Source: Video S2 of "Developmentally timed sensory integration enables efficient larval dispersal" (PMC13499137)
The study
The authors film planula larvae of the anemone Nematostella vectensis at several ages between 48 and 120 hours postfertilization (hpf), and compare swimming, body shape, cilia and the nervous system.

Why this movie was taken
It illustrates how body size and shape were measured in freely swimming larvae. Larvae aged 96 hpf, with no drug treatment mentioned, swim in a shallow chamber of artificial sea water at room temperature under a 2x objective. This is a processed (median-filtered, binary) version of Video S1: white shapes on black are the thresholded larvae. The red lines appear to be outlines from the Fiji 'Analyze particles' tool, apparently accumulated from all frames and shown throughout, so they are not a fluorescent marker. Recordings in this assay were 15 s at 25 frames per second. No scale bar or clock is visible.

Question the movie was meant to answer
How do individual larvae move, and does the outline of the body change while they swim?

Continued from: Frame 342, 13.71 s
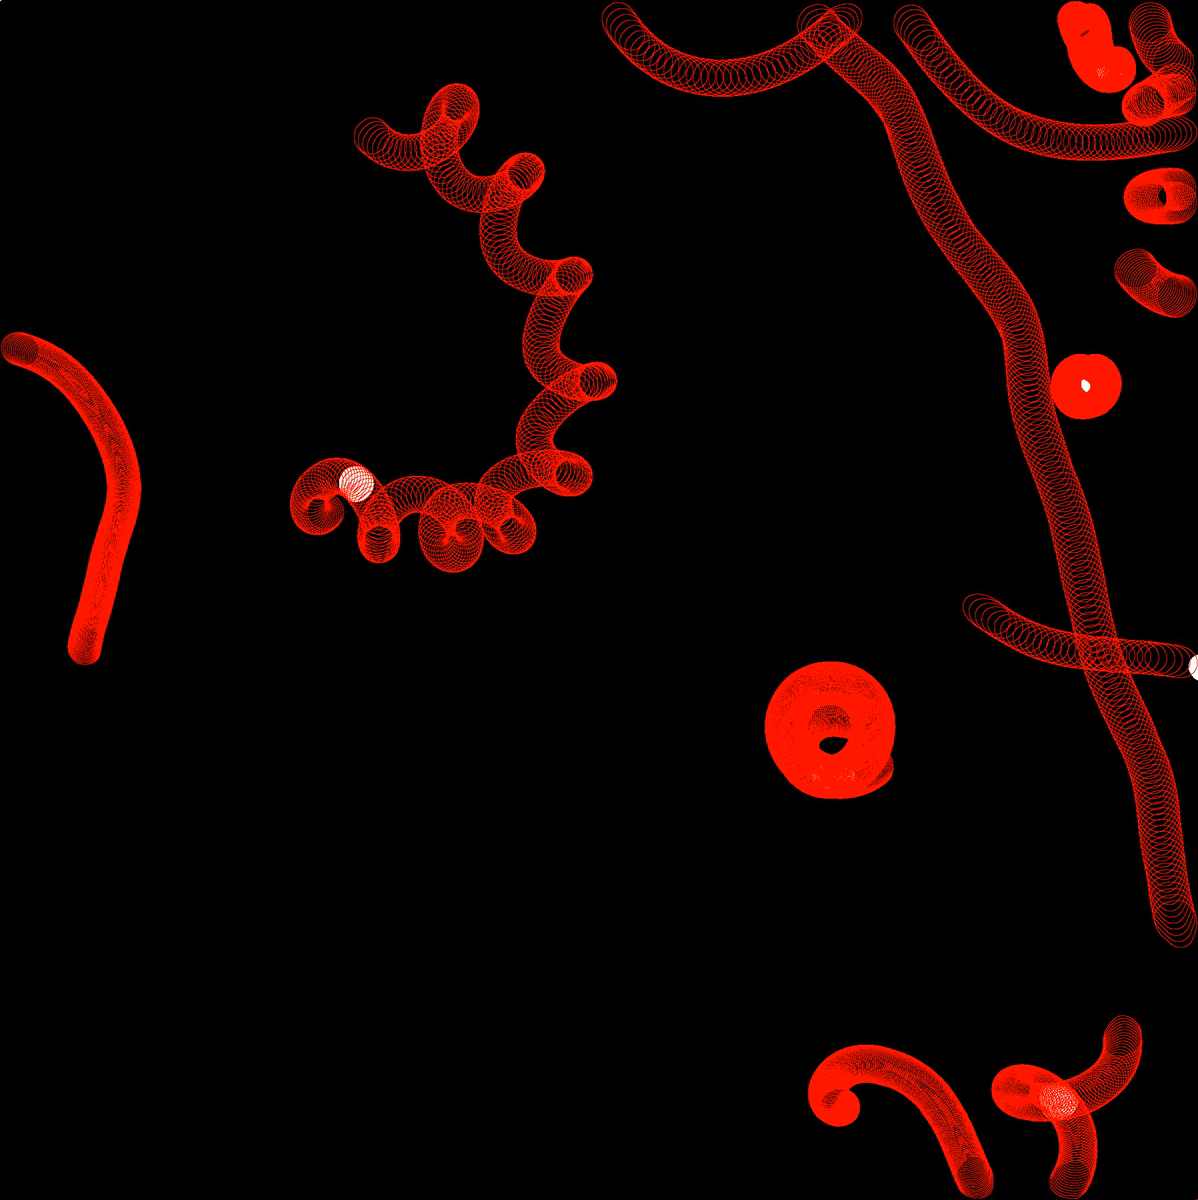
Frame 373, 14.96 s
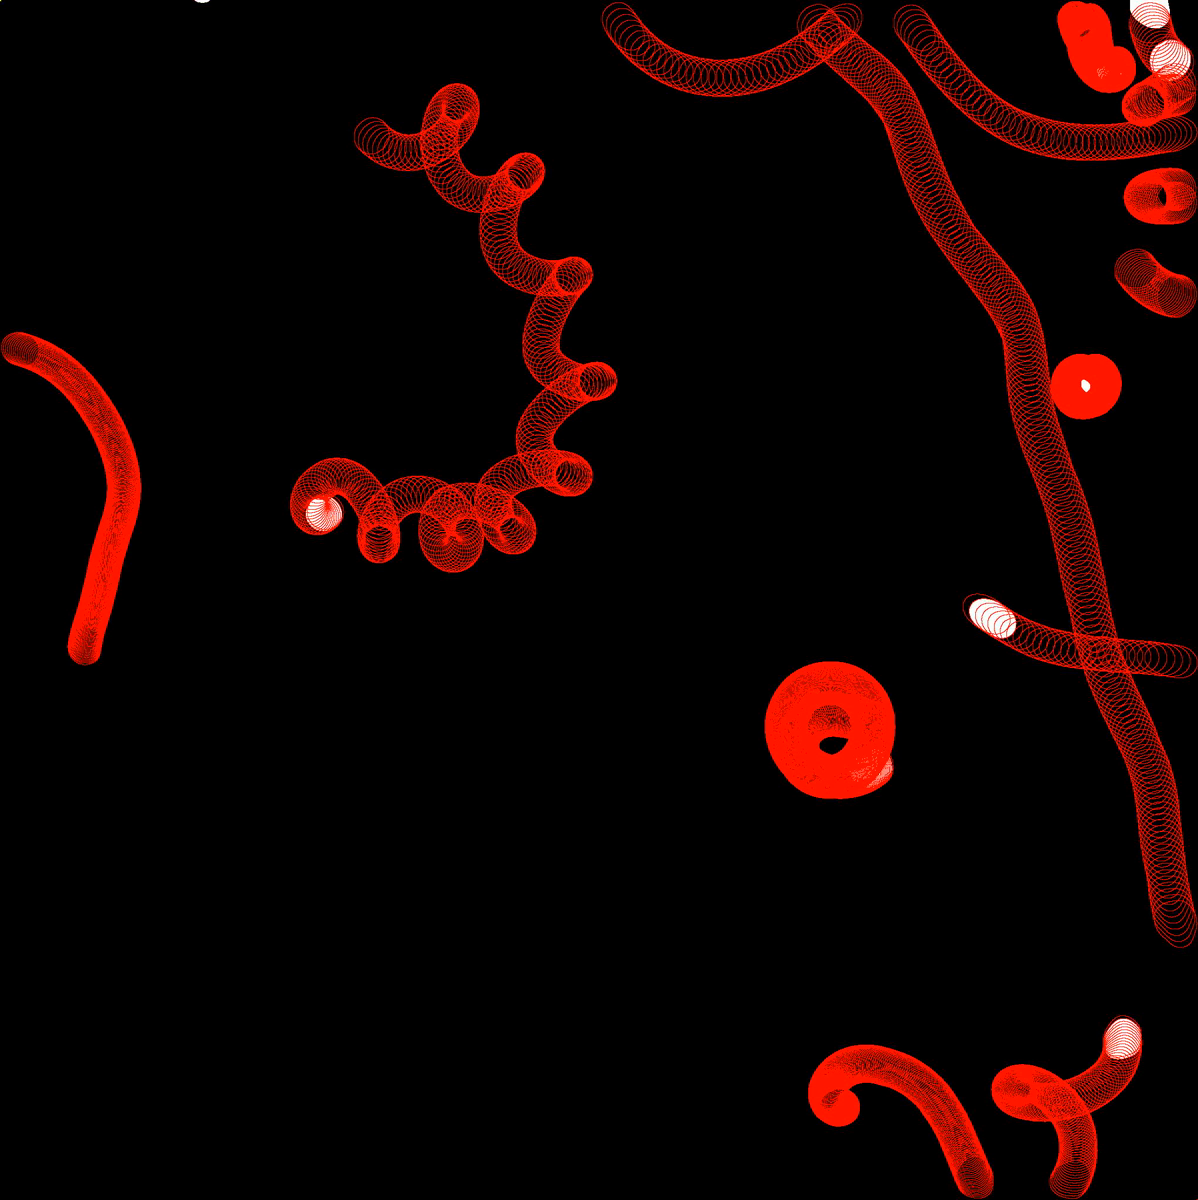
By the end of the 15 s recording, the outline changes that can be followed mostly track orientation and speed, so steady ciliary thrust with different steering still explains most of these paths. The larva entering from the right is elongated, at least 1.5 times longer than wide. It glides at an even pace of about five widths per second while its heading swings by roughly 25-30°, its long axis following without visible flexion. The unprocessed recording shows it strongly blurred, so it swims at a different depth from its siblings. It is probably not the earlier elongated larva, which would have had to return faster than it ever swam in view.

The larva from below turns through about 75° after its stall and regains its length, going from nearly round to slightly longer than wide. This recovery fits tilting and then levelling out, though brief shortening and relaxation remains possible.

The looping swimmer rounds its ninth apex, slowest near 14.8 s, about 1.9 s after the last, so its rhythm continues but loosens slightly. The circling larva edges outward off its ring, so its turning bias is not perfectly fixed. The near-stationary larva is now essentially still.

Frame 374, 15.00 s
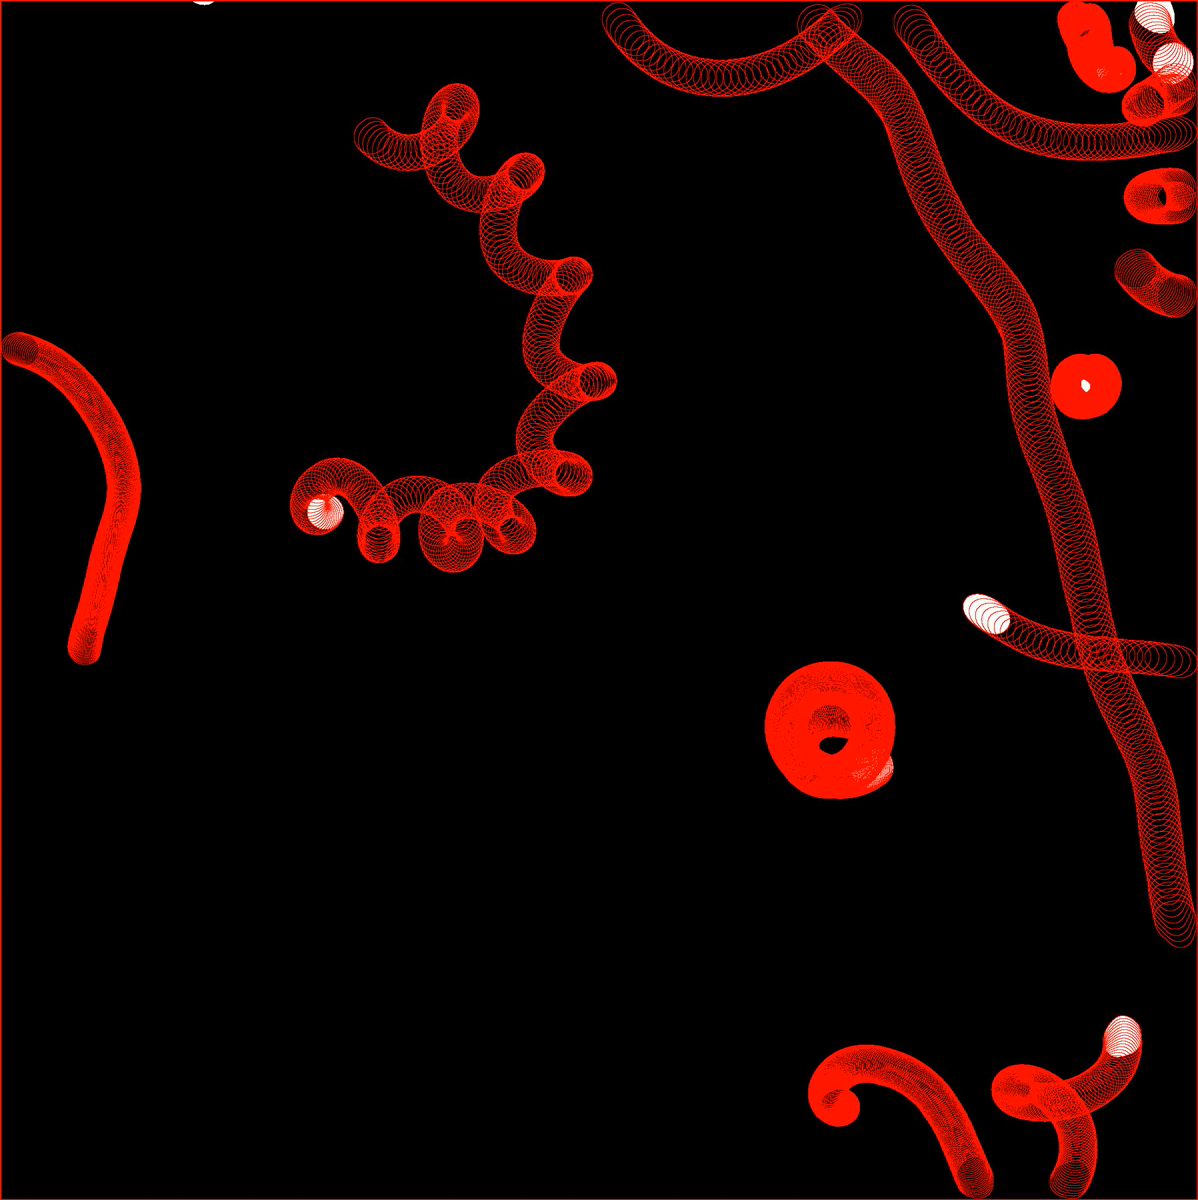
The larvae are simply continuing under thrust. This last step of 0.04 s is too short for any new event, and in many ciliated larvae it would span only about one beat, so stroke-level behaviour is invisible here. The elongated larva advances along its axis by roughly a fifth of its width, without shortening or visible flexion. The larva from below moves only about a third as far, with its slightly oval outline unchanged. The looping swimmer barely shifts, as expected just after its ninth slow point. The circling larva hardly moves over so short a step, and the near-stationary one does not measurably move.

Both the elongated larva and the one from below now fill the outermost outline of their tracks, which supports my opening assumption that each frame was outlined, so spacing reports projected speed. Ciliary propulsion with individual steering remains the simplest explanation, but binary silhouettes cannot exclude small contractions or a role for muscle in shaping asymmetric bodies.

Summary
Planulae probably swim by continuous beating of their single-ciliated ectodermal cells, with asymmetric thrust or body form steering them. At about 4 days muscle is only beginning to differentiate (PMC4088927), so it could add at most limited shape change. Over 15 s these 96 hpf siblings steer very differently. The looping swimmer swings its heading, slows or stalls, and doubles back about every 1.7 s through nine turns, the last slowest near 14.8 s. At the slow points its outline is largest and roundest. From about 3.4 to 10.8 s another larva weaves across the field at 2.5–4 body widths per second, passing half a width from a near-stationary sibling at about 7.2 s without visible avoidance. An elongated larva rounds arcs from 6.9 to 10.8 s, its long axis following its heading. The far-left larva nearly doubles its speed between 5.3 and 7 s as it starts to curve. The lower-right larva, almost still at first, accelerates from about 2.5 s, slides along the lower border, returns as the larva from below, and stalls and reverses at about 12.2–12.75 s. The circling larva completes about one and three quarters laps and rounds up between 1.8 and 4 s.

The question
Movement is clear: larvae weave, arc, circle, loop rhythmically or creep almost in place. Body outline does change, but modestly; the unprocessed recording of the same swim shows this where outlines hide it. The looping swimmer's outline grows by about 8–10% in area as it slows and then flattens along its path. The circling larva's outline rounds and stays round. The elongated larva shortens by about a tenth at constant width, near 7.4–7.9 and 9.8–10.8 s, and slows as it does. The larva from below shortens by about 9% and widens slightly through its stall, then recovers. Tilt toward the viewer explains most of this, because width stays constant in the elongated larva and shape follows projected speed in the looping one. The larva from below and the circling larva could also be contracting or relaxing. One projection cannot decide.

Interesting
1. The looping swimmer's outline and speed cycle together with a period near 1.7 s, whether it stalls or makes an open loop, and the weaving larva's length and heading also oscillate at about 1.8 s, though less regularly. A shared body-spin period on helices of different radius is a simpler guess than a neural rhythm, since helical paths are typical of ciliated larvae (PMC7017327). Two-camera 3D tracking with surface-marked larvae would compare spin with turns; cilia imaging would test for thrust dips.

2. The near-stationary larva is not still. It moves counterclockwise as displayed around most of a ring smaller in radius than its own body, at about 0.15–0.2 width per second, then fades almost to rest after about 12 s. Thrust may continue while one end touches a surface and then drop or be blocked; that part is a guess. Side-view filming and particle flow imaging would test it.

3. The lower-right larva hooks clockwise as displayed, then after meeting the lower border turns counterclockwise, so one animal can turn both ways. Rolling over, or moving between floor and ceiling, could flip the sense of a fixed body asymmetry. Confidence is low with so few animals; scoring turning sense against depth in many larvae would test it.

